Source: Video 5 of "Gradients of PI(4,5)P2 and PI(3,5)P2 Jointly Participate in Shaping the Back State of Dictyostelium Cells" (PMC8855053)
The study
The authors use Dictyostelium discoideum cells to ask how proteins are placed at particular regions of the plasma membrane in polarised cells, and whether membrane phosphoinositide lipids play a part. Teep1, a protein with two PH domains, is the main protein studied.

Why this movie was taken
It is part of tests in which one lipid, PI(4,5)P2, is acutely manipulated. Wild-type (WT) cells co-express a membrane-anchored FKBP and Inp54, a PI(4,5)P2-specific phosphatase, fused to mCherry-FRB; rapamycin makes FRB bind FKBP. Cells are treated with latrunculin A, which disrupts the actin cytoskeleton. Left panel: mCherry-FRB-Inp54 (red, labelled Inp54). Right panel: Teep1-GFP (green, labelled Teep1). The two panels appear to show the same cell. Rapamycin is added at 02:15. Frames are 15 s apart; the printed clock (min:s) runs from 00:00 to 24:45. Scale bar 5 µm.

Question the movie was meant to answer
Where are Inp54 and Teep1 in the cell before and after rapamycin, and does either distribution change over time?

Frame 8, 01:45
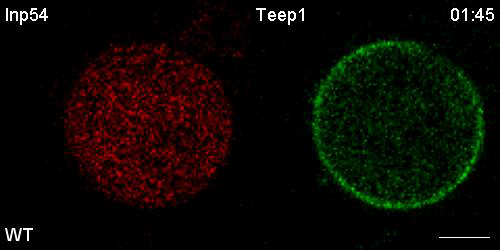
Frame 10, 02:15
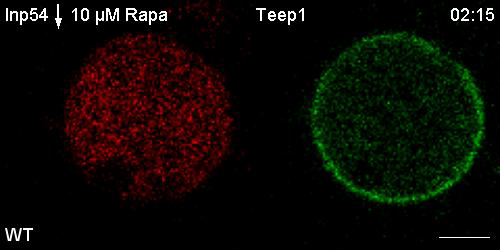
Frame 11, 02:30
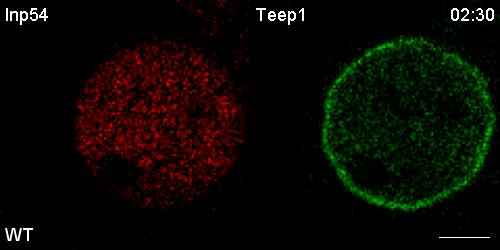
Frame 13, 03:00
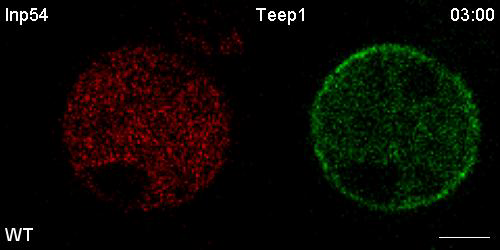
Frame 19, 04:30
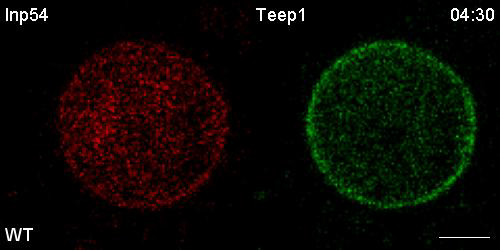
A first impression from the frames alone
Teep1 briefly leaves one side of the membrane right after drug addition, then returns while Inp54 is still accumulating. Seen: 30 s after rapamycin the Teep1 cytosolic pool brightens. By 03:00-03:45 the lower ring is weak or almost lost, with a sharp stretch missing at 03:30, and the ring closes again by 04:15. Inference: a loss that reverses as membrane Inp54 rises does not simply report PI(4,5)P2 removal. It could be a transient front-like domain in a cell with disrupted actin, set off by flow or solvent or arising spontaneously, from which a back-type protein is expelled. A vacuole under the same stretch raises a second possibility, that the vacuole pressing on or fusing with the membrane locally changes its lipids. Part of the loss may be a section change.

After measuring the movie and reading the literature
A rear-marking protein briefly leaves one membrane side
In one amoeba without working actin, the rear-marking protein Teep1 left up to a third of the cell edge just after a drug was added and returned within about 90 seconds, most likely a brief patch of front-type signalling, although no front marker was filmed and the drug's role is untested.

What could not be tested comes first. No front reporter, vehicle control, phosphatase-dead control or z-stack exists in these movies, so the cause of the gap is inferred.

What is seen. In one WT cell without working actin, Teep1 leaves the lower side of the membrane from 30 s after rapamycin. The gap reaches about 120° at 03:30-03:45 and the ring is whole by about 04:15-04:30. It is the only such episode in 100 frames, and frames 12-16 are the five deepest losses. Cytosolic Teep1 rises 36% while red cytosol is unchanged, and membrane Inp54 on the same arc rises from 15 to 35 units. A section change alone is therefore unlikely, although the radius falls 2%.

Does it repeat? Only one other movie is comparable: Video 6, one pikfyve- cell. It has 13 gap episodes, covering 3 of 10 frames before the drug and 47 of 74 from frame 11. Gaps thus occur without rapamycin in that cell. The pattern is coherent in time (0.78, shuffled maximum 0.20), and green is reduced more than red at 43 of 43 gap minima. Of six episodes of four or more frames, three travel at 6.4-10.5 µm/min and three barely move.

Best reading, about 70%: a front-type signalling patch that expels a back protein. Teep1 lies opposite a PIP3 reporter in moving cells and in a cAMP gradient under latrunculin. Latrunculin-treated cells form PIP3 domains that exclude PTEN and move at about 10 µm/min.

Evidence against. A vacuole lies under the WT gap in 4 of 5 frames, against a base rate of 0.04, so it may bias or cause the gap; but in 33 other frames a vacuole underlies a ring at 0.97 of normal, and at frame 16 none is there. In Video 6 red also dims below 0.8 at 11 of 43 gap minima, so part of that dimming is shared. The WT cell shows no later gaps. A cAMP-like response is global and shorter. Direct lipid loss does not explain the return while Inp54 still rises.

Trigger: untested. One event and no vehicle control cannot separate chance, early Inp54 action or the added solution.

The source paper reports partial dissociation, with before/after stills and ratios and a pikfyve- average, and not these gaps. The nearest paper is PMC6203803; Inp54 is also reported to expand PIP3 waves under latrunculin. What remains new is modest: Teep1 shows local reversible gaps without an imposed gradient, in two cells.

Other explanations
1. Vacuole pressing on or fusing with the membrane, about 13% (raised). For: vacuole under the deepest point in 4 of 5 WT gap frames, base rate 0.04. Against: at frame 16 none is there; in 33 other Video 5 frames a vacuole underlies a ring averaging 0.97 of normal, never below 0.6; at frame 11 it underlies ring of 1.21; in Video 6 only 10 of 50 gap frames have one (base 0.07). It may bias position.
2. Section or focus change, about 10%. For: radius -2%, shifting vacuoles, shared red dimming in Video 6. Against: red on the same WT arc rises, the upper ring brightens, green cytosol +36% with red cytosol unchanged.
3. Direct PI(4,5)P2 loss under locally recruited Inp54, about 5%. For: ring red starts to rise at frame 12. Against: Teep1 returns while Inp54 keeps rising for about 10 min.
4. Global receptor response, about 2%. Video 4 loss is all round and mostly over by 18-30 s (Fig 1H,J); this one is one-sided and lasts 75-90 s.
Flow as trigger is disfavoured: LatA-treated cells are reported not to respond to shear. Not tested here.

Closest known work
Nearest: PMC6203803 (opened, passages). LatA-treated cells show PIP3 domains without directional preference, with PTEN mutually exclusive; travelling waves with caffeine. Same: local loss of a back protein without actin. Different: PTEN, PIP3 imaged, starved cells.
PMC6413885 (opened, passages): spontaneous PHcrac patches under LatA, and Inp54 recruitment expands PHcrac waves under LatA. Same manipulation; different: front reporter, giant cells.
PMC6432713 (opened, passages): Ras excitability drives Ras/PIP3 waves in LatA + caffeine cells.
PMC8479871 (opened, passages): domain speed about 10 µm/min.
PMC12380181 (opened, passages): review; back proteins dissociate on switching to the front state.
PMC8415421 (opened, passages): shear response needs actin.
PMC8855053 (source, opened).
Left as new: Teep1 itself showing such local, reversible gaps without an imposed gradient, in 2 cells (1 WT, 1 pikfyve-).

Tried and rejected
A convex-hull outline was unstable, replaced by a step-edge fit, then by a fit on both channels. An earlier reading of one continuous rotation in Video 6 (149 to 338° from frame 18 to 30) joined separate episodes and is withdrawn; within episodes 3 of 6 travel and 3 do not. Frames after 84 of Video 6 excluded because outline fits fail. Trigger timing: not testable with one event and no vehicle control.

